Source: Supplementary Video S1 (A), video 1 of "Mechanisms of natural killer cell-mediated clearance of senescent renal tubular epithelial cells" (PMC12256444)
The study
The authors co-culture mouse primary tubular epithelial cells (PTEC), either made senescent by gamma-irradiation and long culture or kept as short-term non-irradiated controls, with NK cells purified from mouse spleen, and study how the two cell types interact.

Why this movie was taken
Live imaging of the co-culture, here most likely the non-senescent control; a companion movie shows senescent PTEC. NK cells are GFP+ (green); PTEC are red (RFP+ in the caption, although the methods list GFP/CFP imaging). One field is shown, with a boxed region that appears enlarged in the inset at top left. Zeiss 980 microscope. Timing is inconsistent: the caption says 8 h, the methods 7 h with one picture per 3 min; the file has 115 frames. No clock or scale bar is visible.

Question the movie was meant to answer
How do the number, distribution and grouping of NK cells on the PTEC layer behave over the recording?

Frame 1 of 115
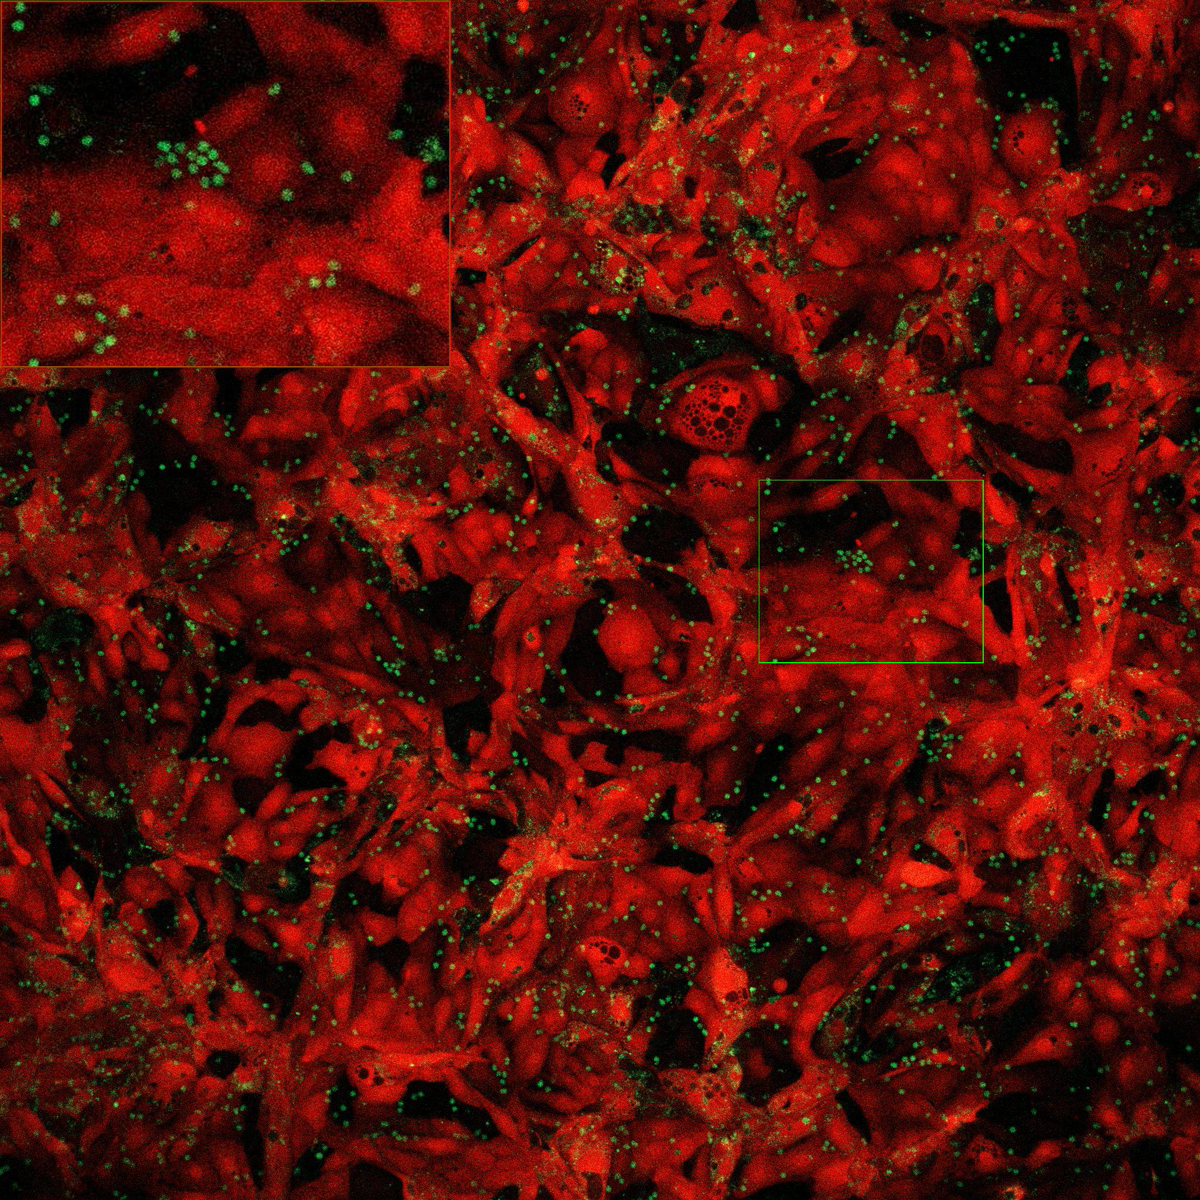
Mouse tubular epithelial cells, which line the kidney tubule in vivo, share this culture with NK cells from spleen. An NK cell tests each cell it touches, weighing activating signals, such as stress ligands read by NKG2D, against inhibition from self MHC class I. If activation wins, it stays, forms a synapse and can release perforin and granzymes. Senescent cells often raise such ligands, so this layer, probably the non-senescent control, tests what NK cells do when targets should offer less provocation.

At the start, the RFP+ epithelium forms a broad but incomplete sheet of unevenly sized, variably bright cells. A few are large and full of vacuoles, so the layer already contains stressed or degenerating-looking cells, though that alone does not show senescence. Some apparent gaps contain dim granular signal and may hold epithelial cells lacking RFP.

Hundreds of small, round GFP+ NK cells lie mostly singly or in small groups over both epithelium and gaps, as expected of cells that have recently settled. The boxed region holds a loose group of roughly 15 to 20, which could reflect attraction, adhesion between NK cells or chance settling. Finer specks within epithelial cells are probably autofluorescent lysosomal material or debris, and could inflate NK counts. One frame cannot show contact duration or killing.

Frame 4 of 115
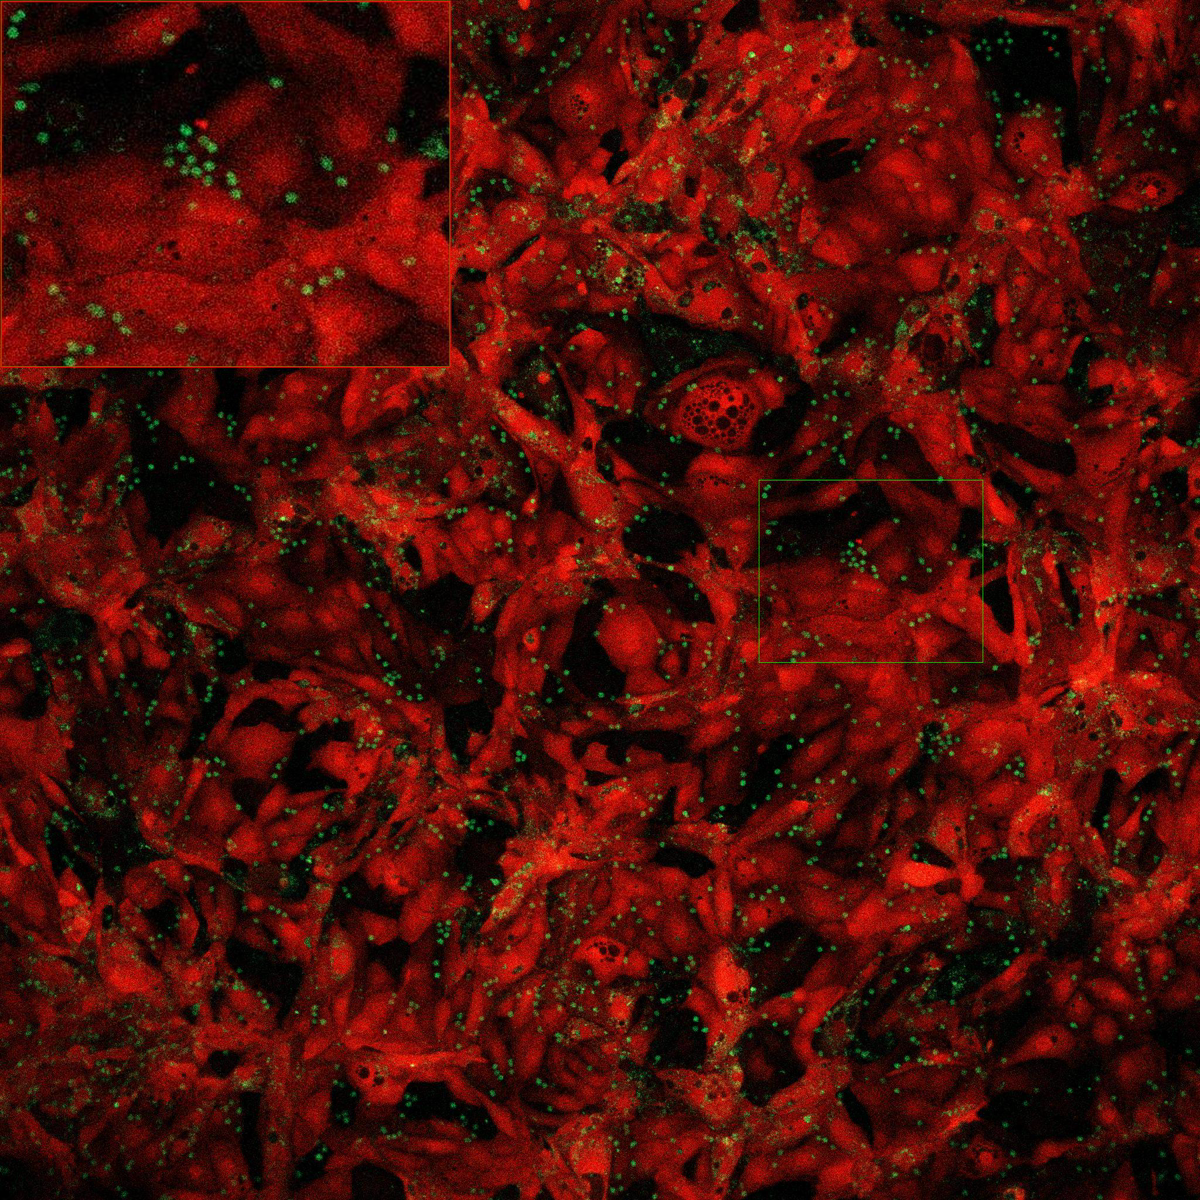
The NK cells are loosely held and shifting locally, while the epithelium stays essentially in place. In about 9 minutes, if images are 3 minutes apart, the boxed group loosens and rearranges, with some members strung out along one edge, yet about 14 or 15 cells still sit together. That persistence makes a purely momentary overlap less likely, and the changing spacing argues against a tightly bound aggregate. Weak adhesion between NK cells, or a shared attachment to the cell beneath, could explain both.

Nearby NK cells appear displaced by up to a few cell diameters in differing directions, while others barely move, with no common drift. Slow crawling is probable, though rounded cells could also be jostled by the medium, and identities are uncertain between images. The large vacuolated epithelial cell remains intact, and no killing is evident. The slight dimming affects GFP and RFP equally, in abrupt steps that go up as well as down, so it is a brightness change of the recording rather than bleaching or epithelial damage.

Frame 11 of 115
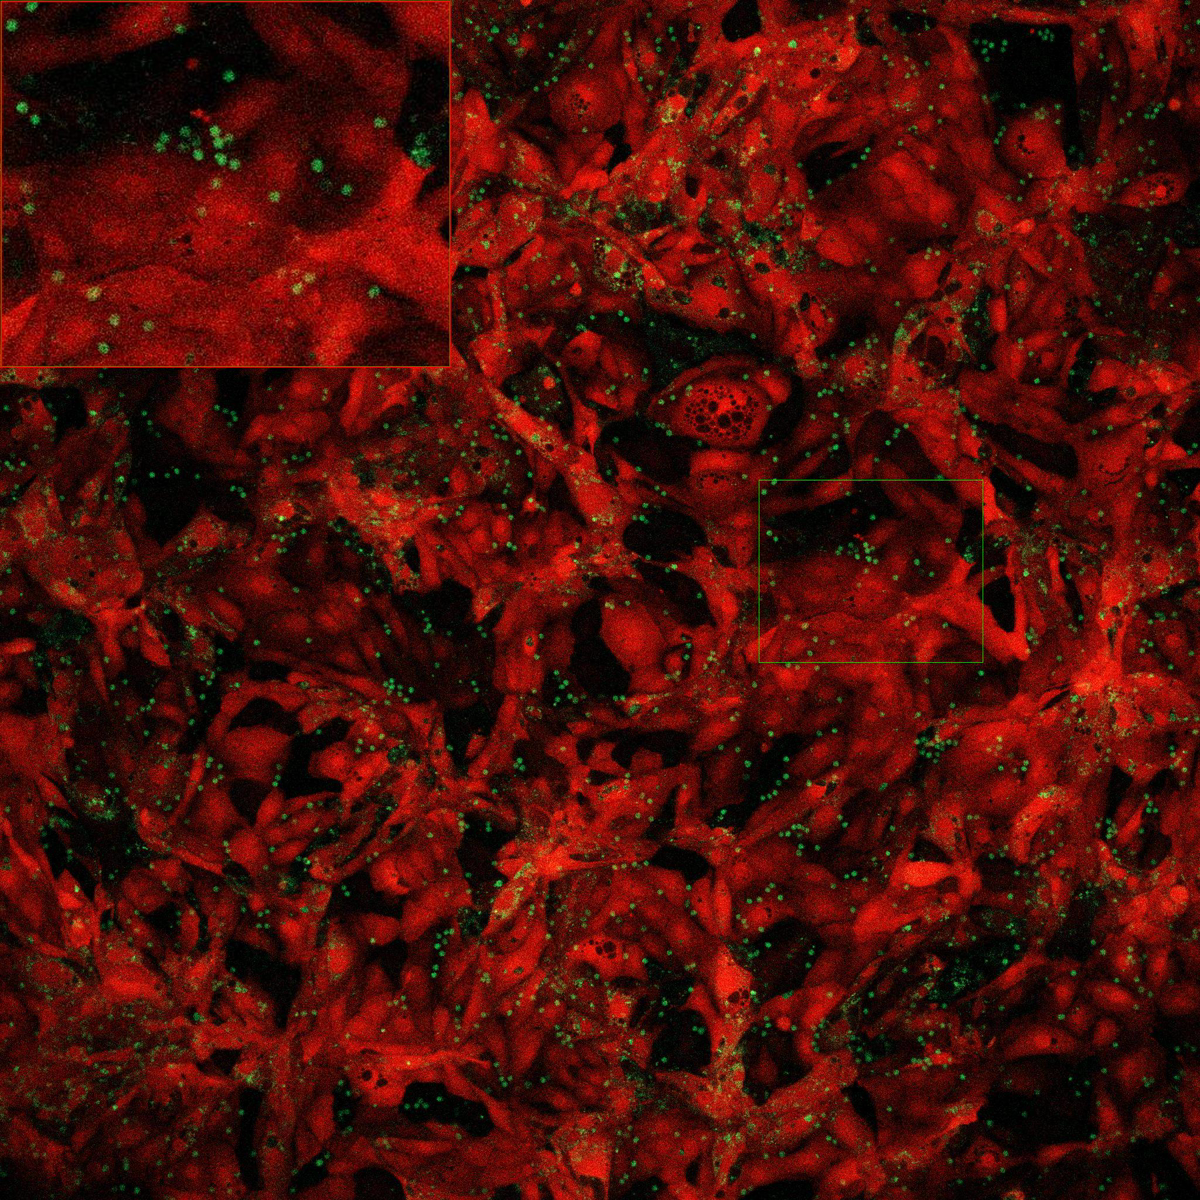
The NK cells keep exchanging positions without settling into one arrangement. Over about 21 minutes, if images are 3 minutes apart, the boxed group strings out and partly gathers again, ending as roughly a dozen loosely spaced cells at the same edge of the epithelium. Holding that place while rearranging favours weak adhesion or a locally attractive surface over tight NK-to-NK binding, although individual cells may have been replaced. A second group of about 15, below the box, stays together instead, and the tip of a bright RFP+ epithelial cell comes to lie against its members. This makes it the clearest candidate here for sustained contact with one target. Most NK cells stay round; polarised crawling cannot be resolved.

The epithelium is also moving slowly: some gaps narrow while others open, as expected of living cells extending and retracting their edges, probably through actin and myosin. The large vacuolated cell persists, its vacuoles differently arranged, perhaps partly through focus. No epithelial loss can be tied to NK contact.

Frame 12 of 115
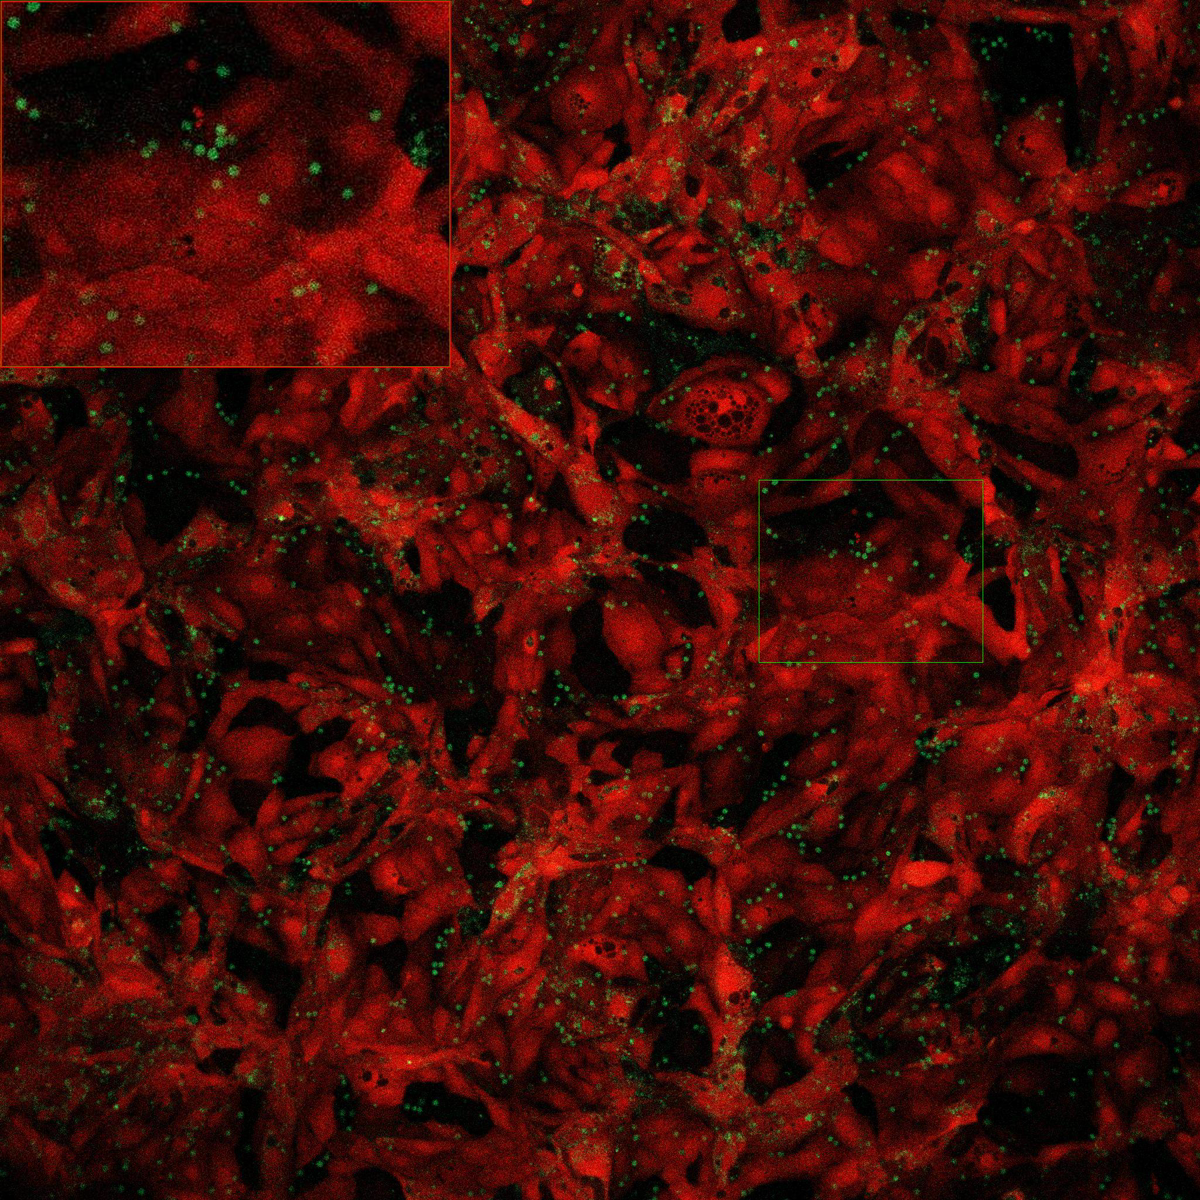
The NK cells are making small local moves rather than migrating. In one interval, about 3 minutes by the methods, many shift by less than a cell diameter. In the boxed group, the members nearest the gap are rearranged by perhaps one to two diameters, while two single cells beside them on the epithelium barely move. This unequal movement between neighbours fits differing adhesion or weak crawling better than flow of the whole medium, though cell identities are still uncertain. The group keeps its place with about ten cells, too close to the previous count to call a loss.

Small RFP+ bodies lie against this group. They are probably epithelial fragments or blebs, and NK cells could be held by such material, but nothing shows that they produced it. Another group, below and beyond the box, stays together where epithelium borders a gap. The epithelium does not visibly change, and no cell rounds up or detaches beneath NK cells.

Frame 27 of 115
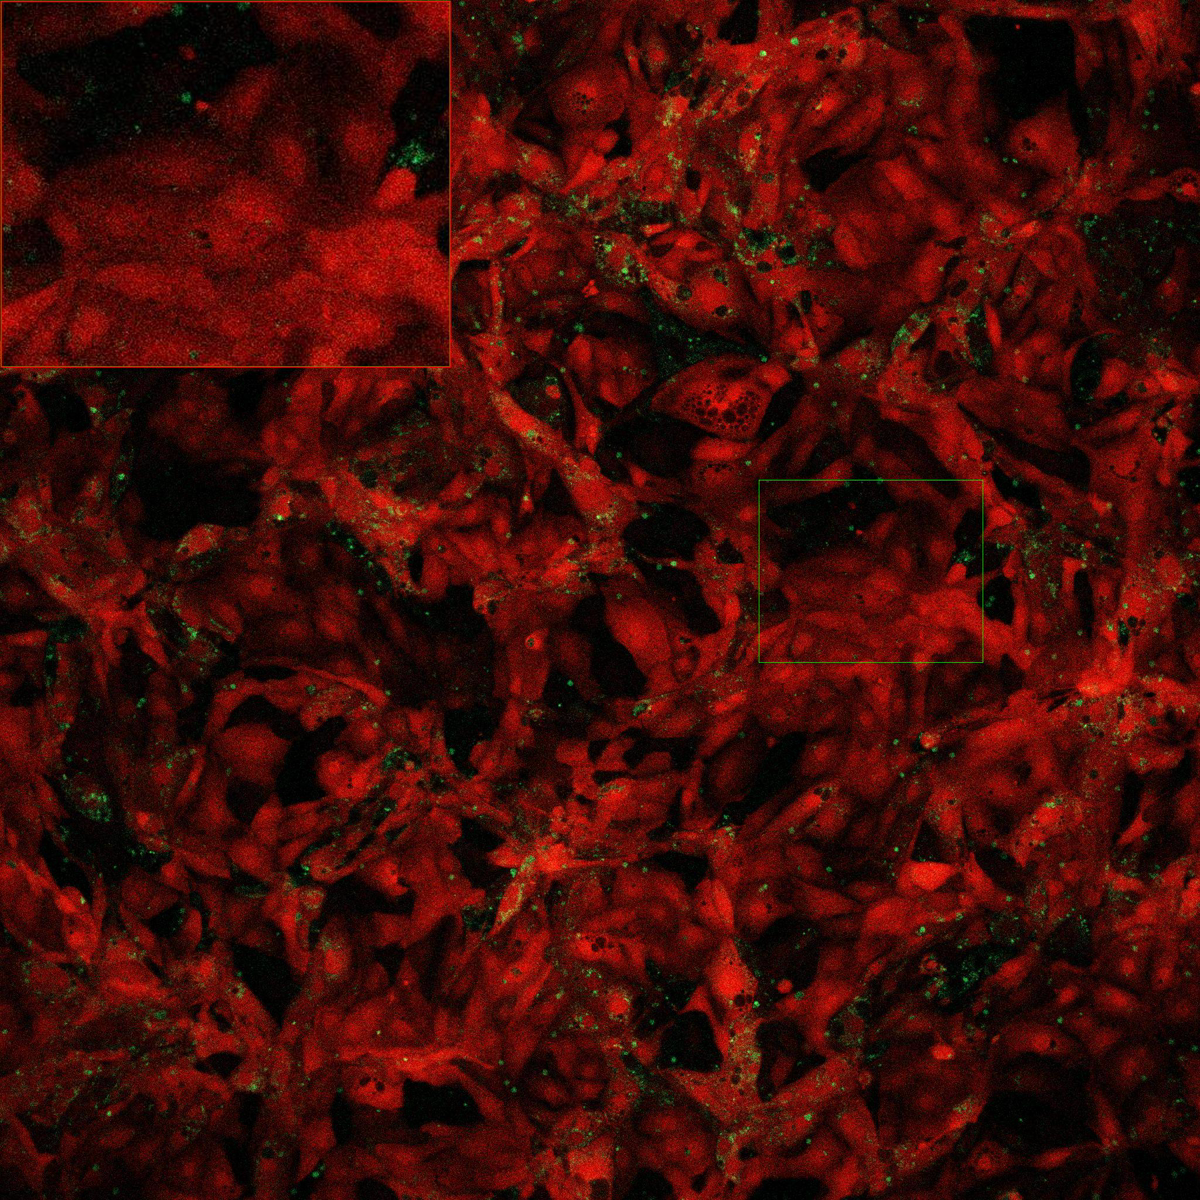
The NK cells largely disappear from the imaged layer over about 45 minutes, if images are 3 minutes apart, while the epithelium stays in place and equally sharp. About half are gone by frame 18 and close to nine in ten by frame 27; the boxed group falls from about ten cells to one or two. Its early persistence was therefore not lasting attachment.

Across the field the loss is about as fast over gaps as over epithelium, so the surface beneath does not decide it. Single NK cells keep nearly full brightness, then fade roughly where they lie within one or two images while neighbours stay bright. Bleaching or a sinking focal plane would dim neighbours together. Rapid leakage of GFP from dying NK cells, or lifting off one by one, fits better, and leakage need not leave fragments.

Below the box, the NK group arcs around an elongated RFP+ epithelial cell that draws in and rounds into a compact body by about frames 18–20, and the body outlasts most of the group. NK-induced injury could do this, but so could ordinary retraction; one case without a death marker does not show killing. Elsewhere the epithelium shows no widespread loss.

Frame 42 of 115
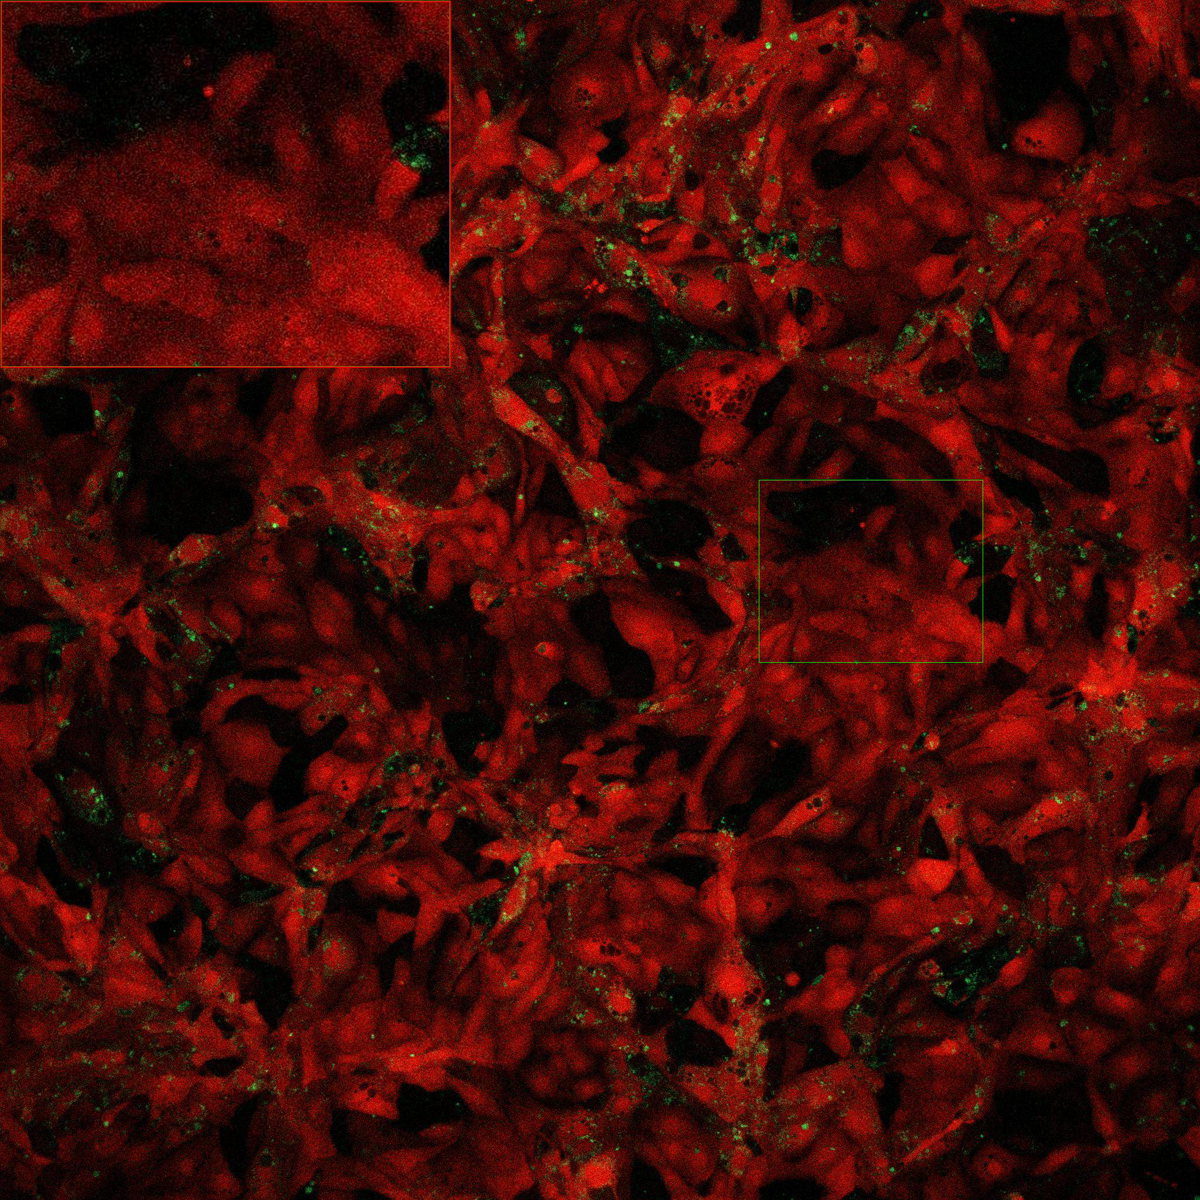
The layer now loses the last of its recognisable NK cells, mostly within the first 15 to 20 minutes of this 45-minute interval at 3-minute spacing. By about frame 33 the count reaches a floor set by the fixed granules. The last two beside the boxed gap disappear, and only scattered round GFP+ cells remain, with no new groups. A sinking focal plane is an unlikely cause, since NK cells on the dish go too while the epithelium stays sharp. NK death, with loss of GFP, or detachment out of the imaged layer fits better, though a single plane cannot show where they went. If the persistent granules are autofluorescent, they say little about GFP.

The epithelium persists and keeps remodelling. The oblong cell at the edge of the boxed gap, already there from the start, stands out as space opens beside it. The large vacuolated cell draws in its outline, shifts about one NK-cell diameter away from the gap behind it and rearranges its vacuoles but stays intact. The rounded RFP+ body below the box also remains, a little smaller and rounder, almost free of NK cells. With few NK contacts left and no widespread epithelial loss, sustained attack is not supported here.

